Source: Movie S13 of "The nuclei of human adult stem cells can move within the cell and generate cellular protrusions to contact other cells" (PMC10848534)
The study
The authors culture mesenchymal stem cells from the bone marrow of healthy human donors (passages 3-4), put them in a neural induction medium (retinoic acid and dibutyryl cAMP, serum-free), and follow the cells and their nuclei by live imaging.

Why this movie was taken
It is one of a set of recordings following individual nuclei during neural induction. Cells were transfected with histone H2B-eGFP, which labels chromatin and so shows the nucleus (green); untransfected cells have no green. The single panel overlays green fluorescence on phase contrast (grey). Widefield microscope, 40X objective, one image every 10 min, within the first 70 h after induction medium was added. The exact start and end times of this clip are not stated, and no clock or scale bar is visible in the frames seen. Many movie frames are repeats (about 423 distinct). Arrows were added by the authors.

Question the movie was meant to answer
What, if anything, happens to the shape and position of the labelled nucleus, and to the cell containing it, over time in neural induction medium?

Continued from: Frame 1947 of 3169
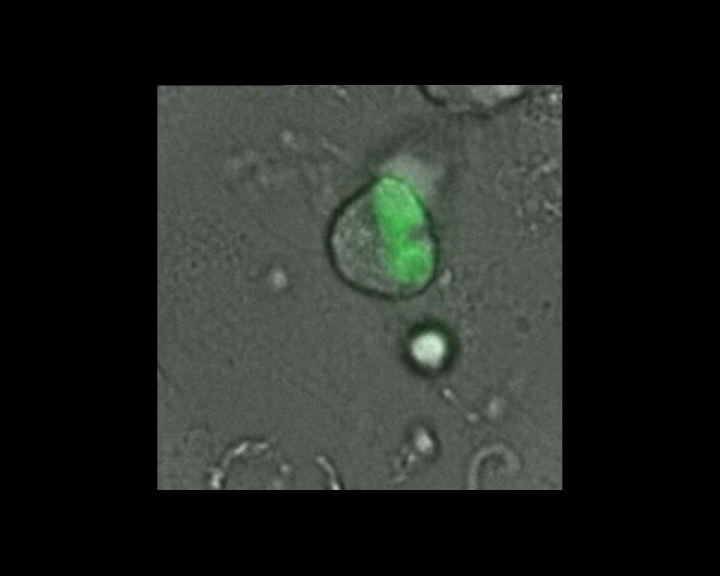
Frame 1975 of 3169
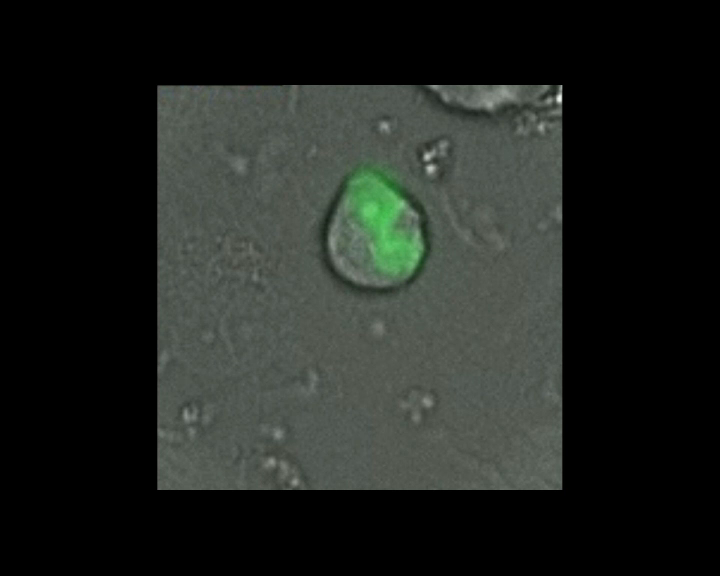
The nucleus keeps its two lobes, and the constriction between them becomes better defined. If repeats are even, this takes about 40 minutes. The cleft opens into a wider notch holding granular cytoplasm, while the face toward the main granules, nearly straight before, becomes slightly hollow at the same level. Indentation from both sides fits a perinuclear cytoskeletal band better than a pocket of cytoplasm alone, although a slight roll of the cell could also expose the waist.

The larger lobe tilts by perhaps 15 degrees and fills the tapering end of a teardrop-shaped cell. A brief shoulder beside it smooths again, so the cortex still yields to the nucleus without a lasting furrow over the cleft. The chromatin bridge persists, with no condensed chromosomes. A round spot comes into focus in the larger lobe; it stands out in phase contrast with no extra H2B, so it is probably a nucleolus, not dense chromatin.

The refractile body shifts far and is then gone, so it was probably loose in the medium. A second, blurred body beside the cell comes and goes without changing the nucleus.

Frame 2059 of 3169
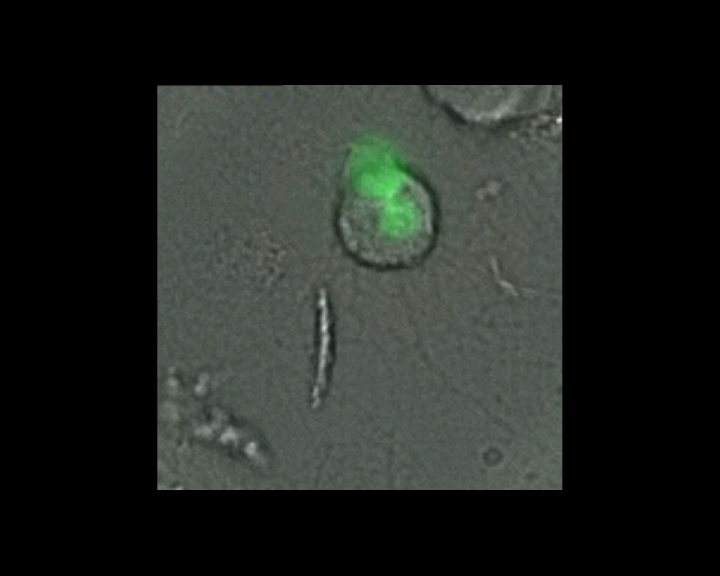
The cell is pushing the nucleus's larger lobe out of its rounded body while the smaller lobe stays inside, so the nucleus now straddles a neck in the cell. If repeats are even, this takes a little under two hours. The lobe first fills a corner of the margin; shoulders then deepen on both sides, mostly in the middle of the interval, and the resulting snowman-like outline persists. Almost no granular cytoplasm enters the bulge. Cortical tension around the body probably squeezes the lobe through a weaker region, though internal motors could push it.

The nuclear waist lies just inside this neck and narrows. Because it formed beneath a smooth cortex, the neck did not create it, but a cortical constriction may now reinforce it, so I was too quick to play that down. The smaller lobe rounds up and leaves the margin, with granules now between them, as a perinuclear band might produce. The bridge persists without condensed chromosomes, so this is still not division. The larger lobe's blurred tip may simply lie out of focus.

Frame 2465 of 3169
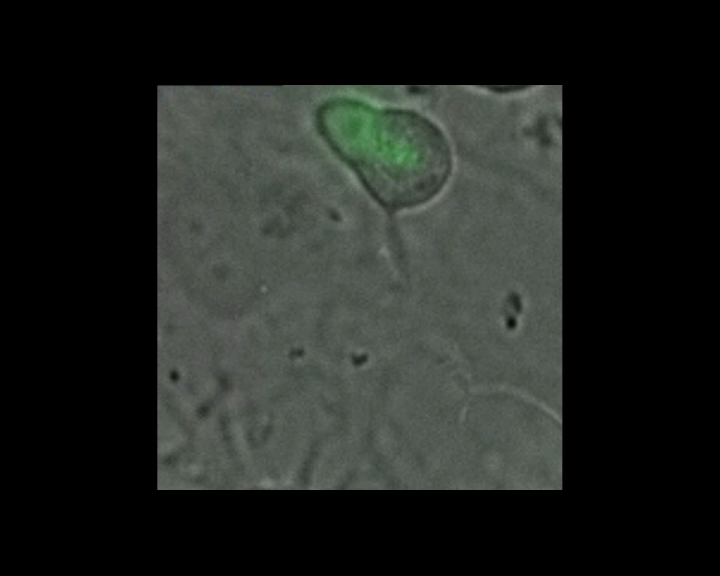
The nucleus loses its sharp waist and becomes a broad lobe with a tapering extension, while fine lines tether the base of the rounded cell. If repeats are even, this takes about nine hours. The chromatin bridge first lengthens into an hourglass; the smaller lobe then narrows along the far margin as the nucleus tilts from nearly upright to oblique. The cell's neck largely smooths at that stage without restoring an oval, so a cortical neck is not required for the elongated shape; internal cytoskeletal pull or a persistent band could be. A one-sided notch returns at the end. H2B remains connected, and its final dimming comes with refocusing.

The cell margin clearly encloses the larger lobe, so the nucleus is deforming the cell without being expelled.

Thin lines run out from the cell's base, away from the larger lobe, from early in the interval, coming and going with focus. At one of them the body is drawn to a corner early on, and late on to a point with a thicker-looking line over half as long as the body. Lines seen this long at the base of a cell that has pulled in suggest retraction fibres under tension more than a newly grown neurite; neural identity is unproven. The nearby granular patch shifts similarly to the cell, so trailing migration is not established.

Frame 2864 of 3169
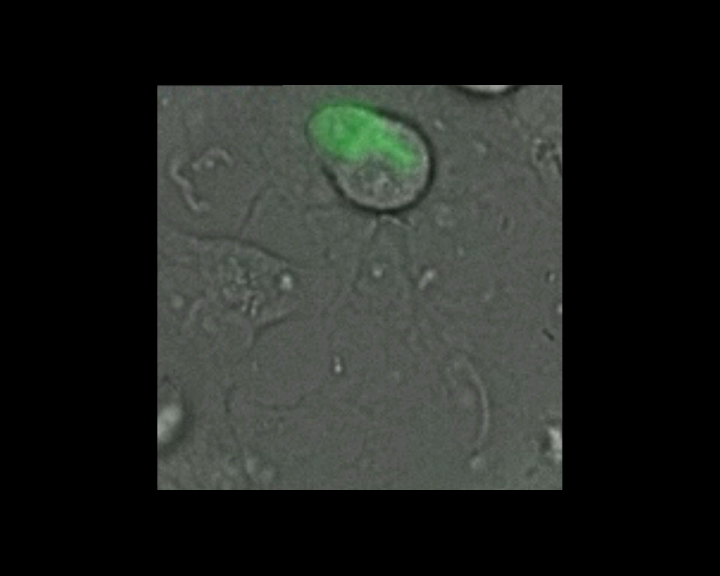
The nucleus keeps its broad lobe and tapering extension but bends over the granular cytoplasm, while the cell tucks it back into an egg-shaped outline. If repeats are even, this takes about nine hours. The notch first persists, smooths into a teardrop, returns as a neck, then largely disappears. The extension survives both outlines, so a cortical neck is not needed to maintain it. In roughly the last three hours it narrows into an arm along the far margin, and a hollow opens facing the granules. Organelle crowding or microtubules there probably help bend it, though rolling could expose the curve. H2B stays connected and unfragmented.

The lines at the cell's base still fan out as several fine threads and none has grown into a process; the base briefly flattens between two of them as if under tension. This favours retraction fibres or folds in the thin skirt, their fading mostly focal, over a neurite.

The granular neighbour gains a tapered outline with concave edges, probably thickening or retracting, though focus contributes.

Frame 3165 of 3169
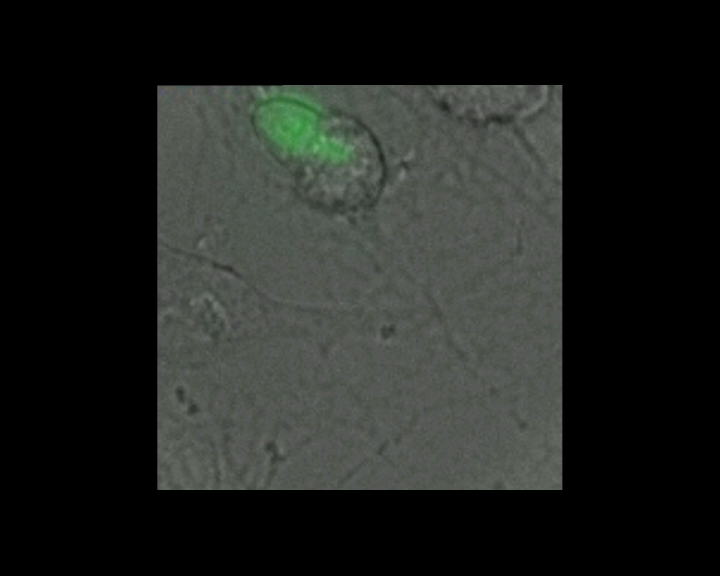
The cell pushes its larger nuclear lobe outward again, and the nucleus repeatedly bends and straightens, ending as a nearly straight club. If repeats are even, this takes between six and seven hours. A neck deepens in the first half, eases, then returns. The hollow facing the granules opens and closes several times, and only in roughly the last two hours does the narrower arm settle away from the far margin among granules. Reversible bending like this fits crowding or cytoskeletal pull on a pliable arm. Bright specks over the arm look like overlying granules rather than chromatin fragments. H2B stays connected, with no mitotic figures or sign of pyknosis.

Opposite the larger lobe, the body draws into a corner and, midway, a long thread. The corner then rounds off while faint lines remain beyond it, favouring a tensioned retraction fibre over a growing neurite. The granular neighbour shows a broad tapered extension toward this cell on and off through the first half, then looks flatter, so my suggestion of continued retraction is weaker, though focus contributes.

Over the whole clip, the nucleus becomes off-centre, mobile and repeatedly reshaped within a rounded cell, without division; stable neural processes are not shown.

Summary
A spread mesenchymal stem cell normally holds its nucleus flat and oval through adhesion, actin tension and the lamina. Here the cell loses that spread shape, and its nucleus becomes mobile and pliable. If repeats are even, clip times are approximate as follows. By 2 h the oval nucleus has shifted and turned. At 8.5-10 h, as the cytoplasm retracts into a rounded body, the nucleus creases along a line and gathers into a smaller, off-centre, kidney-shaped mass; its bright area more than halves while total H2B signal falls only modestly, so this is thickening or folding, not loss. From 10 to 36 h the nucleus moves around the cell's edge, alternating between bean, half-moon and fuller oval. From about 37 h it is two-lobed, and by 41-43 h a cleft and chromatin bridge are clear. By 46 h the larger lobe bulges through a neck. From about 51 h the nucleus is a broad lobe with a tapering extension, which in the last ten hours repeatedly bends and straightens. Loss of flattening tension, organelle crowding and cortical squeezing probably all contribute, but none was labelled. H2B never fragments or forms mitotic chromosomes.

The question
The movie answers the descriptive question clearly for one cell. The nucleus leaves its central, smooth oval state (frame 1), becomes eccentric and hollow-faced (470, 694), fills out again (1331), becomes two-lobed (1699-1975) and ends club-shaped (3165). It repeatedly changes position and orientation. The clip alone cannot say how much is the nucleus moving inside the cell and how much is whole-cell rolling; in a companion recording a lobed nucleus turns by about 90 degrees while the cell projections its authors mark are described as staying put, so internal movement is plausible. The cell rounds up (421-470), bulges around the nucleus (694, 2059) and does not respread; the lines at its base look like retraction fibres and stable neural processes are not shown. In the group's uninduced companion movie a labelled nucleus stays a smooth oval in a flat cell for most of 20 h, so the change probably depends on the induction conditions. Without neural markers, cytoskeletal labels or a serum-free control lacking the inducers, this movie cannot tie it to neural differentiation rather than serum withdrawal, stress or detachment, a long-standing dispute in this field [PMC8187441].

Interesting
1. The two-lobed shape persists for hours beneath a smooth cell margin and after the neighbour leaves (1699-1975). A perinuclear actin, microtubule or vimentin band, or local lamina weakness, could hold it; surplus lamina area would let the nucleus take such shapes without stretching [PMC10308086]. I am fairly sure of the cleft, unsure of the cause. Test: image labelled lamin and cytoskeleton in 3D, then cut or depolymerise each candidate and see whether the cleft relaxes.

2. The nucleus bulges out with almost no granules, and the cortex later reabsorbs it (694, 1366, 2059). The nucleus may plug a weak cortical region under pressure from myosin. Confidence is moderate, because a change of viewing angle alters the profile. Test: follow myosin II and cortical actin in 3D with a fixed mark on the cell surface, with blebbistatin and LINC disruption.

3. Neighbours round at different times, one is elongated while others are round, and some make transient contacts with this cell (904-1885). Rounding may be reversible and influenced by adhesion or cell cycle stage. I am fairly sure of the asynchrony, unsure of the rest. Test: track many cells with a cell-cycle reporter at different densities, with and without cAMP or serum.

